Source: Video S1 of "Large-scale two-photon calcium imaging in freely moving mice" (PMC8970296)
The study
The authors build a head-mounted miniature two-photon microscope, MINI2P, joined by a thin cable to the laser and detectors, and test it in mice that are not head-fixed.

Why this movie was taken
To try the microscope with three ways of reaching the brain, one per part: visual cortex through a glass window (Part I), medial entorhinal cortex through a prism (Part II) and hippocampal area CA1 through a GRIN lens (Part III). In Parts I and II excitatory neurons express the calcium sensor GCaMP6s from a transgene; in Part III a wild-type mouse received AAV1-syn-GCaMP7f. The sensor brightens when calcium rises. Left: calcium imaging, in grey. Right: the mouse in a box, recorded simultaneously, from below through a transparent floor in Part I and from above in Part III (view in Part II not known). Labels in Parts I and III give 15 Hz and 5x replay; a 5-frame running average is applied. A clock in seconds is printed; it probably restarts with each part. Exact field size is not given.

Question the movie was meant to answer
What does the calcium signal look like in each region while the mouse moves, and how steady is the image?

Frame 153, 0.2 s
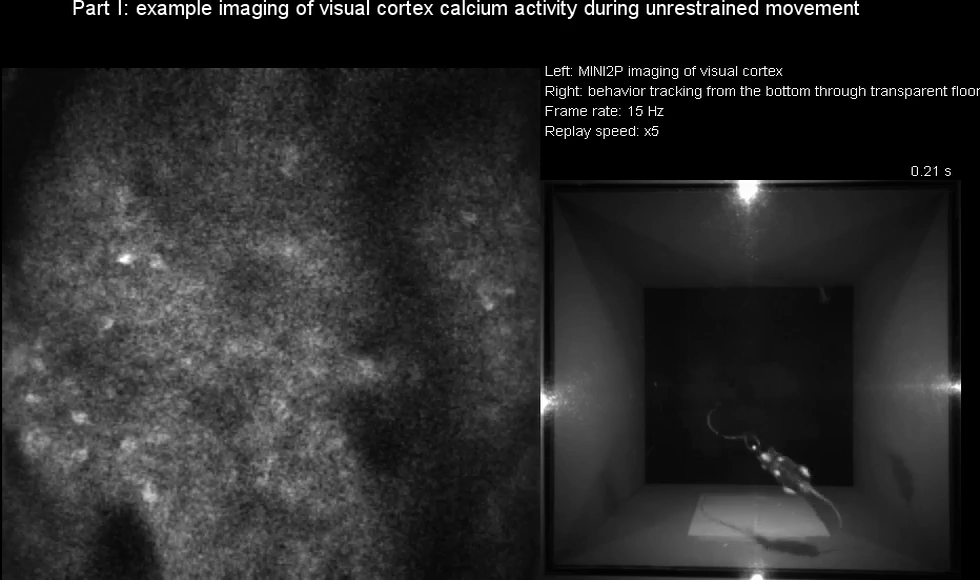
Excitatory neurons of the mouse visual cortex are being watched through a glass window while the animal is free to move. When one of these cells fires, voltage-gated channels let calcium into its body and processes, and GCaMP6s binds it and brightens. In other recordings this sensor rises over roughly a hundred milliseconds or more and fades over a second or so, so brightness reports recent spiking, smoothed in time, rather than single spikes. In a free mouse, these cells can be driven by the scene sweeping across the retina, and work in other preparations shows that locomotion, head movement and arousal also modulate them. The experiment asks whether such signals can be followed cell by cell without movement shaking the tissue out of focus.

At 0.21 s activity looks sparse: a few compact cell bodies stand out, while most of the tissue gives a dim, grainy glow, probably neuropil (axons and dendrites) plus resting or out-of-focus cells. The dark bands and patches are probably shadows of overlying blood vessels, and they make useful landmarks for stability. The mouse is on the floor with its body extended, paws visible from below and the cable leading from its head. One frame cannot show whether it is walking, or whether the bright cells are firing now or simply have high baseline fluorescence.

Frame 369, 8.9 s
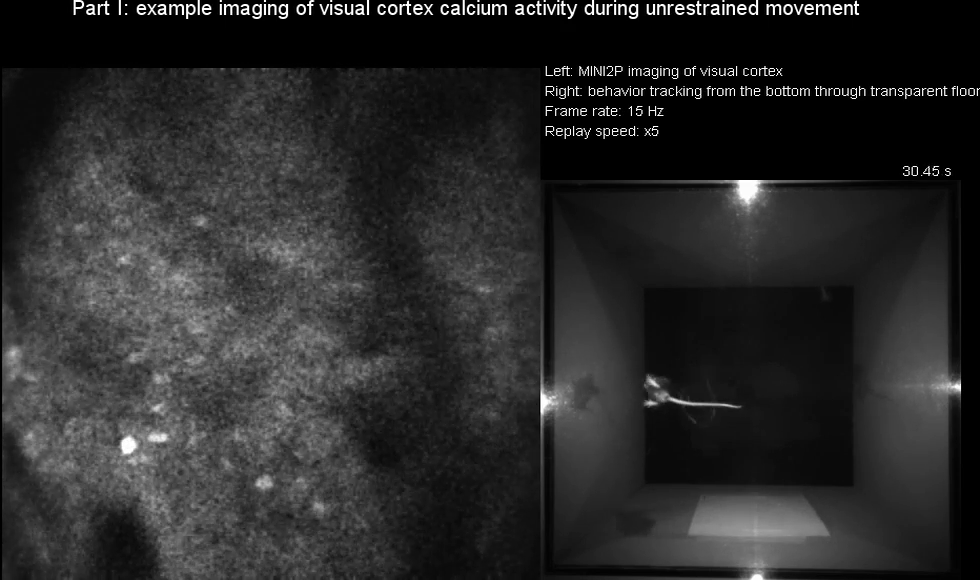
Different cortical neurons take turns being active while the mouse roams the box, and the number active together changes several-fold. The brightest cell at the start had faded by about 4 s and flared again at 24 to 26 s, so its early glow was mostly a calcium transient, not fixed baseline. A neuron far from the lower vessel shadow stays bright from about 7.5 to 19 s, while the mouse keeps to one side wall. As the mouse leaves that wall and crosses the floor, strongly lit cells rise from one to three (15 to 19 s) to about ten (24 to 25 s). Visual motion, running or arousal could recruit cells this way, but one crossing cannot separate them from each other or from chance.

Near the lower vessel shadow, an elongated cell lights up at about 20.5 s and stays lit, though weakening, to 30.45 s. Ten unbroken seconds outlast the decay of GCaMP6s, so it needs sustained or repeated firing. Its rounder neighbour is bright at 6.5 to 11 s, moderately at 25 s and strongly again now. Neighbours rising and falling separately, with the tissue shifting by less than a tenth of a cell width, argue for cell-specific firing rather than drift.

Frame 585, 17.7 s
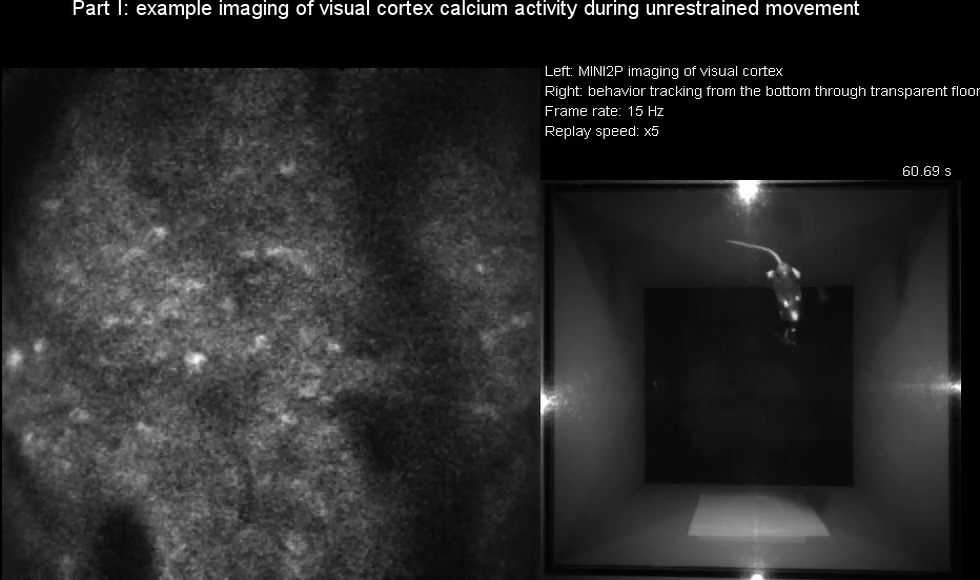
Different sets of cortical neurons keep firing, and the number brightly active together swings several-fold. The round neuron that dominated at 30.45 s peaks about a second later and is back at its starting level by 35.49 s, a fall that fits calcium being cleared and GCaMP6s unbinding once spiking subsides. A loose cluster farther from the lower vessel shadow lights up near 40 s. Only three or four cells are bright at 46.7 to 48.4 s, yet ten to fourteen are bright from about 50 to 53 s, on both sides of the long vessel shadow and several as rings, while the mouse goes from the floor to a wall. By 55 to 56 s three to five remain, and at 60.69 s another, mostly dimmer set is active. Shared visual input or arousal may have recruited the larger group, though chance overlap is possible.

The elongated neighbour fires in separate bouts. It is bright at 35 to 36 s, back in the background from 37 to 42 s, bright from 42 to 45.6 s, dim again at 47 to 49 s, and lit for most of 49.5 to 57 s. Its return each time at the same place beside the vessel suggests renewed firing in a stable focal plane. No clear link between a cell and a place or posture can be drawn here.

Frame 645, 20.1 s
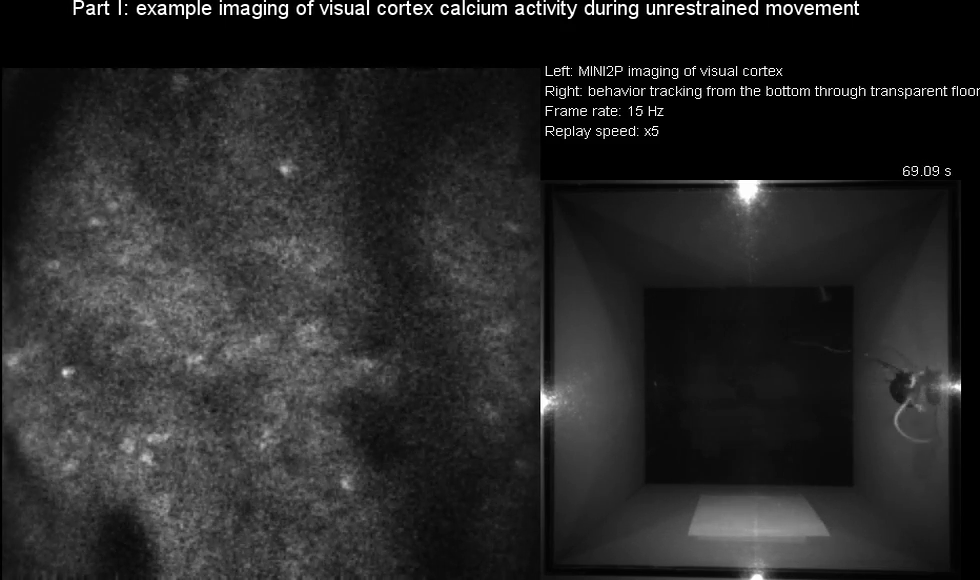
Cortical neurons hand over activity within a second or two, and strongly lit cells become fewer during this run. At 61.81 s, with the mouse in the open, a cluster beside the long vessel shadow is bright; it has largely faded by 63.49 s, when a different pair stands out. Strongly lit cells number about seven at 62.4 s, two at 64.6 s, and one to four once the mouse is at the side wall from about 65 s. The thinning therefore begins while the mouse is still travelling, so stopping does not by itself explain it. Dimmer cells are fewest near 67.5 s and partly recover by 69.09 s with the mouse still at the wall. Work in other mice shows that running and visual motion raise visual cortex activity, but one crossing cannot separate either from chance.

One central neuron dips after 61 s, peaks again around 64 to 66 s, then fades by 69.09 s, as expected if a renewed burst ends and calcium is cleared. A small cell farther from the long vessel stays bright from 65.17 s onward, probably through continued spiking. Above the lower vessel shadow, a few cells brighten at 69.09 s, one at the same spot as at 63.49 and 66.29 s, so the tissue remains in register.

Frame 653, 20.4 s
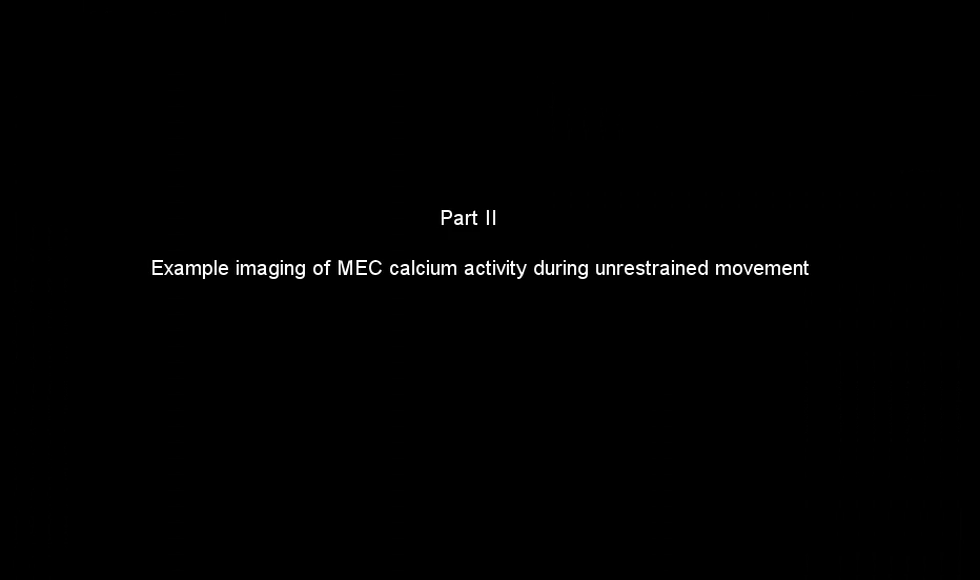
The visual cortex recording ends here, so the loss of every cell, vessel shadow and background glow at 69.65 s is missing image data, not neurons falling silent: calcium clearance would dim active cells over a second or so and leave resting fluorescence behind. The mouse is still on camera, has shifted a short way along the side wall and now holds its tail the other way, so it was not immobile there.

The title card moves us to excitatory neurons of the medial entorhinal cortex (MEC), with no activity to read yet. Other work shows that MEC contains grid, border, head-direction and speed-tuned cells, which help the animal track its position. MEC lies deep at the back of the brain on a steep surface, so a prism is used to turn the light path onto it.

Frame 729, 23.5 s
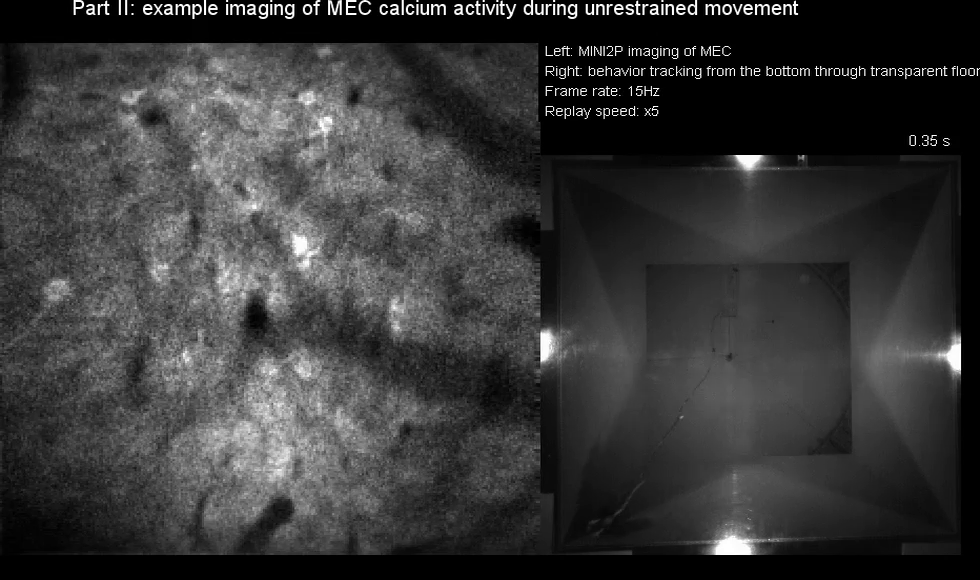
Excitatory neurons of the medial entorhinal cortex are now in view through the prism, in a new recording whose clock has restarted (0.35 s). About a dozen cell bodies stand out, most only moderately, with the strongest group a short way from a large dark oval. They sit in a broad glow that probably mixes neuropil with resting or out-of-focus cells. Bright cells may have fired recently or may simply carry more GCaMP6s, and a single frame cannot separate these. The compact dark ovals are probably vessels cutting through the focal plane, and the broader, blurred bands are probably shadows of vessels nearer the surface. Both can test stability.

The cable leads to a dark shape in a corner, probably the mouse, seen from below according to the label. In other work on freely moving mice, MEC holds grid, head-direction, border and object-vector cells (PMC8851479). Border cells fire along walls, while grid and head-direction cells follow location and heading, so a corner could engage several types. None can be identified here without many visits.

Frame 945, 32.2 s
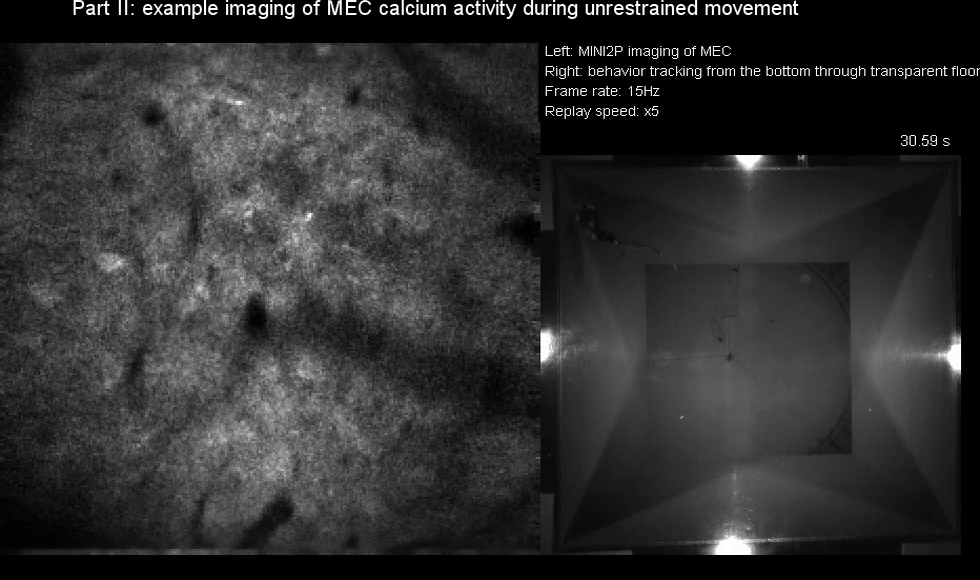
Excitatory neurons in MEC are firing in waves as well as singly while the mouse travels between walls, corners and open floor. Several cells are lit in the first seconds, about ten strongly at 3.7 s near one wall. Almost none are lit from 7 to 15 s, as the mouse crosses and then lingers in a corner. Six to eight scattered neurons are strongly lit from 20 to 23 s, with the mouse in the open and then near a wall, and most have dimmed by 25.55 s, as expected once spiking drops and calcium is cleared. The group near the dark oval that was brightest at 0.35 s is much dimmer by 5.39 s, so its early brightness was largely a calcium transient, and a different cell that flares at 5.39 s is only faint at 10.43 s.

The whole field also dims by about a fifth to a quarter over the first 14 s, equally in vessels and tissue, so that part is probably bleaching or a change in light rather than neurons falling quiet.

One neuron on the other side of the oval is active near one wall at 5.39 s and again far away at 20.51 s. A grid cell with several firing fields could do this, but so could tuning to heading or speed, and two visits cannot decide. The oval and vessel shadows hold their positions to within about a tenth of a cell width.

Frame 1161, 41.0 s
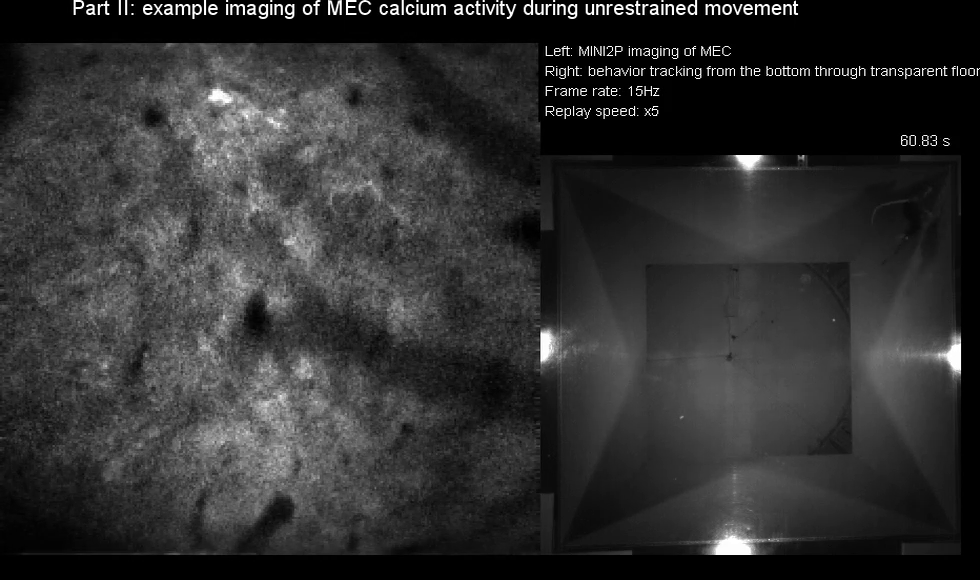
MEC neurons keep firing in isolated episodes as the mouse covers much of the box, with few cells strongly active at any moment. One neuron far from the central oval flares at 35 to 36 s, calcium lighting its body and a tapering process, probably a dendrite. It dims within two seconds, brightens again more weakly around 40 s and is gone by 43 s, so it probably fired two bouts. A cell beside the broad vessel band flares strongly from 48 to 51 s, overlapping with one beside a smaller oval that is bright from about 49.5 to 52.5 s.

A neuron between the far cell and the smaller oval lights up at 40.1 to 40.7 s and again at 55.8 to 56.4 s, each time with the mouse leaving the same corner region. It is dark at 38 to 39 s, when the mouse is deeper in that corner, so place alone is not enough; heading or speed could matter, and two bouts do not decide.

At 60.27 to 60.83 s, in another corner, a bright cell and several thin, curved processes stand out. The processes light up within about a second while vessel positions and sharpness stay the same, so calcium rising in dendrites or axons fits better than a focus shift.

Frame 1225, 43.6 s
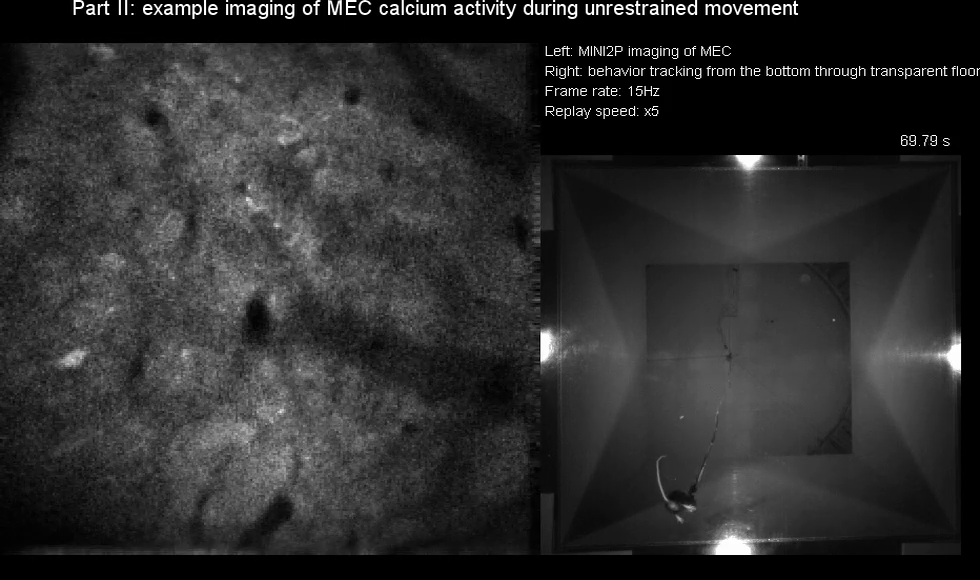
MEC neurons are handing over activity within one or two seconds as the mouse runs from one corner, along a wall to the next corner, then along the adjoining wall, and six to nine are strongly lit together from about 62 to 66 s. The cell near the thin vertical vessel that fired at 40 and 56 s fires again from 62 to 65.3 s, its strongest and longest bout, as the mouse runs down the wall into that same corner. A ring-shaped neighbour joins it by 63.63 s. Both have largely faded by 66.99 s, when the mouse has left, as expected if spiking dropped and calcium was cleared. A third bout near one corner favours some spatial tuning, yet the cell stayed dark when the mouse sat in that corner from about 12 to 16 s, so heading, speed or unreliable firing must also be considered.

The bright cell from 60.83 s dims, then a cell at the same spot flares at 65.31 s, so it probably fired again. Another flares with its process at 68.11 s and is only a faint ring at 69.79 s, when a different cell is brightest.

The fine branches seen at 60.83 s are gone by 61.4 s, while others light up at 63.63 s. Vessel sharpness barely changes until a slight softening at 69.79 s, so brief calcium rises in processes explain these flashes better than focus changes.

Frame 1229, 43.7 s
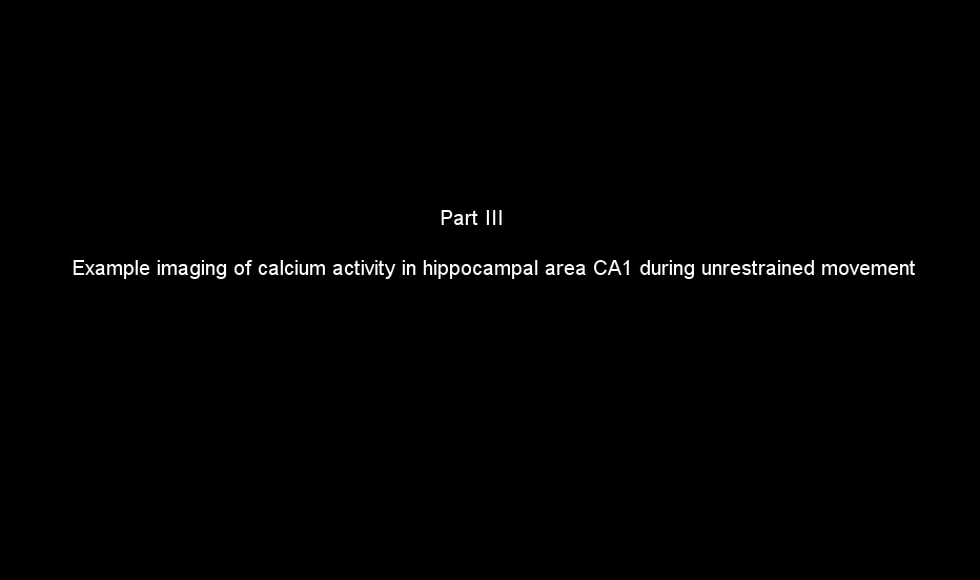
The MEC recording ends with its neurons still active: one cell was bright at 69.79 s, so its disappearance here is a cut to a title card, not a loss of calcium signal.

The next tissue is CA1, a hippocampal output area that receives input from CA3 and directly from entorhinal cortex. In other work, many CA1 pyramidal cells are place cells, silent over most of a box and firing in bursts in one or a few places, so sparse, brief transients would be expected. CA1 lies beneath the cortex, hence the GRIN lens, which relays the image from depth.

The sensor also changes. The synapsin promoter works in neurons generally, so interneurons could be labelled alongside pyramidal cells, and expression may vary between infected cells. GCaMP7f decays faster than GCaMP6s, so shorter flashes would not by themselves mean shorter firing. No CA1 activity can be read yet.

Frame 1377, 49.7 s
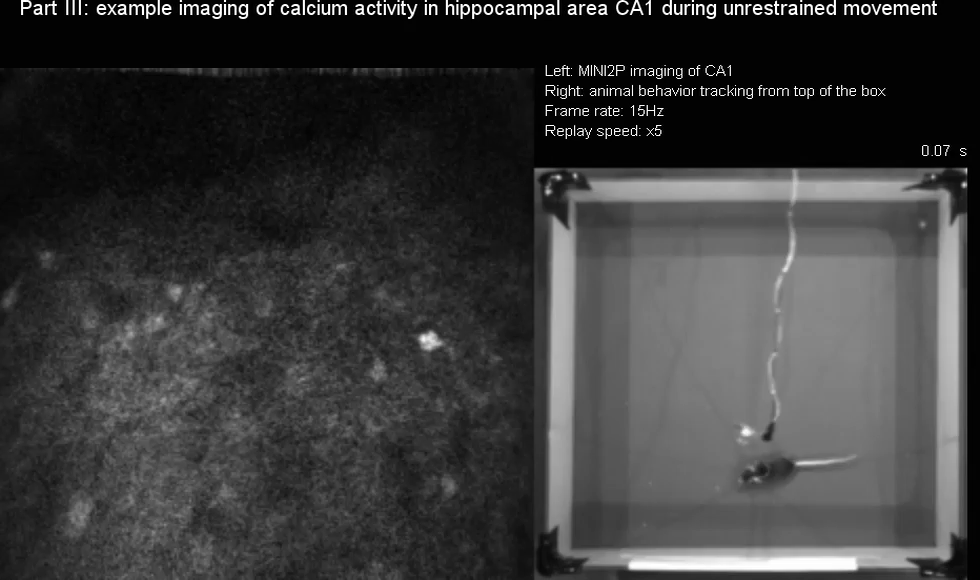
CA1 neurons are now in view through the GRIN lens, and at 0.07 s on the restarted clock only one compact cell body is strongly bright. A handful of others are faint against a diffuse, grainy glow, probably neuropil mixed with resting or out-of-focus cells. Sparse activity is what place coding would predict, since the mouse occupies one spot on the open floor and most place cells would be outside their fields. The bright cell could be such a cell firing, but also an active interneuron, or a virus-infected cell with high GCaMP7f levels; only its later rise or fall can help decide.

Signal is much weaker along one side of the field. Sparser infection, a tilt of the cell layer out of focus or weaker light collection near the lens edge could explain this, so missing cells there need not be silent. No sharp vessels stand out, so the faint cells themselves must serve as stability landmarks.

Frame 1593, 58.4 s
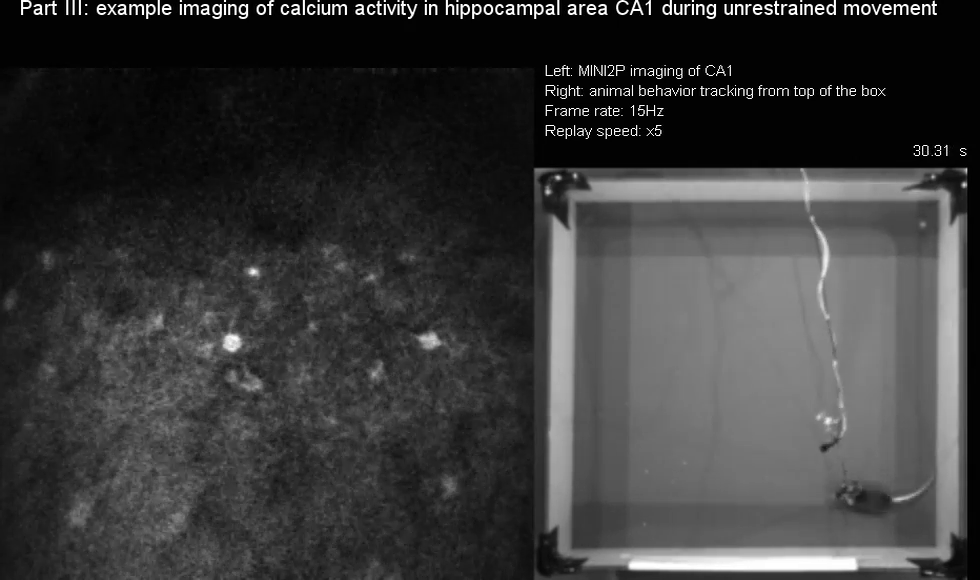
CA1 neurons are firing in sparse, individual episodes while the mouse tours all four corners. One neuron flares at 1.75 s as the mouse turns in a corner, fades by about 4 s, stays dim while it goes round the other side of the box, and flares again from 19 to 24 s as it runs up the wall adjoining that corner and lingers at the next. A small curved structure beside it, probably its dendrite or a neighbour, brightens too. The glow is back near its starting level by 27 s. GCaMP7f decays too fast for one burst to last five seconds, so firing was sustained or repeated. Returning in the same side of the box is what a place field would give, but two bouts cannot show one. By 30.31 s, near a different corner, two other compact cells are bright, one for less than a second and one for about three.

The cell brightest at 0.07 s never disappears, but it rises strongly from 25.8 to 29.2 s, while the mouse runs down a wall and across to another corner. A glow visible everywhere makes a single compact place field an unlikely cause of its baseline; high sensor expression or sustained firing fits better, with real bursts on top. It and the faint cells hold their places to within about a tenth of a cell width, so the imaging plane looks stable.

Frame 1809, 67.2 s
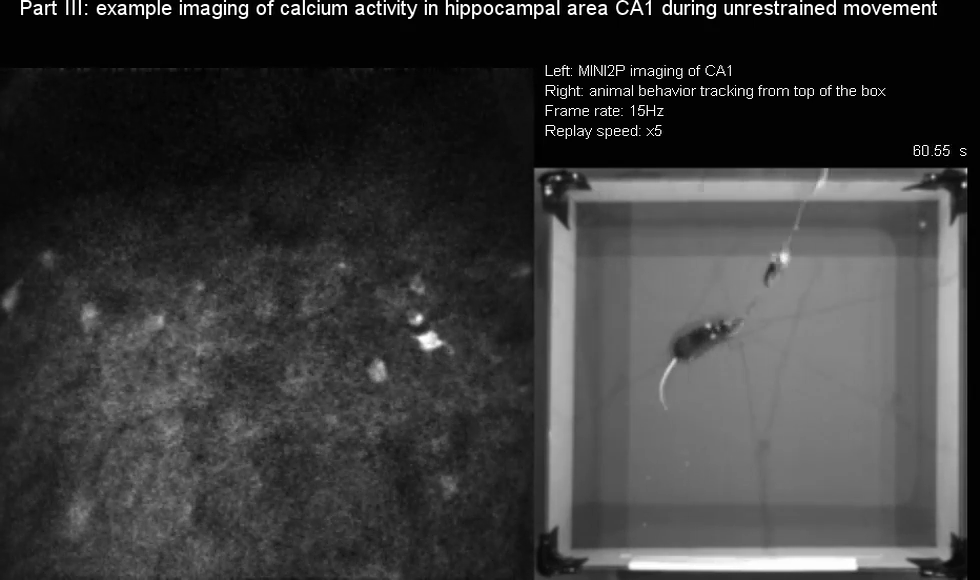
A CA1 neuron that fired earlier does so again when the mouse returns to the same side of the box, while other cells fire one or two at a time. The neuron that flared at 1.75 s and at 19 to 24 s is bright from 39.3 to 46 s, as the mouse runs along a wall to the same corner and back, and again from 56.6 to 60.5 s, as it sets out from the adjoining wall across the floor. All four bouts start in one half of the box, and the cell is dim while the mouse is in the other half at 33 to 38 s and 48 to 51 s. That is what a broad place field would give, but the third bout outlasts the return past the midline, and heading or speed may contribute.

The two compact cells bright at 30.31 s have faded by 35.35 s and stay dim at 50.47 s, although the mouse is near that corner each time, and a different neuron flares at 35.35 s. Place cells can fire unreliably between passes, and heading or exact position could also explain this.

The persistently visible cell rises from 45.4 to 47.7 s and again from 59.4 to 61 s, with a short process, as a small neighbouring structure lights up at 60 s. High sensor expression may explain its baseline, but these rises probably reflect real firing. Faint cells hold their places, arguing against focus drift.

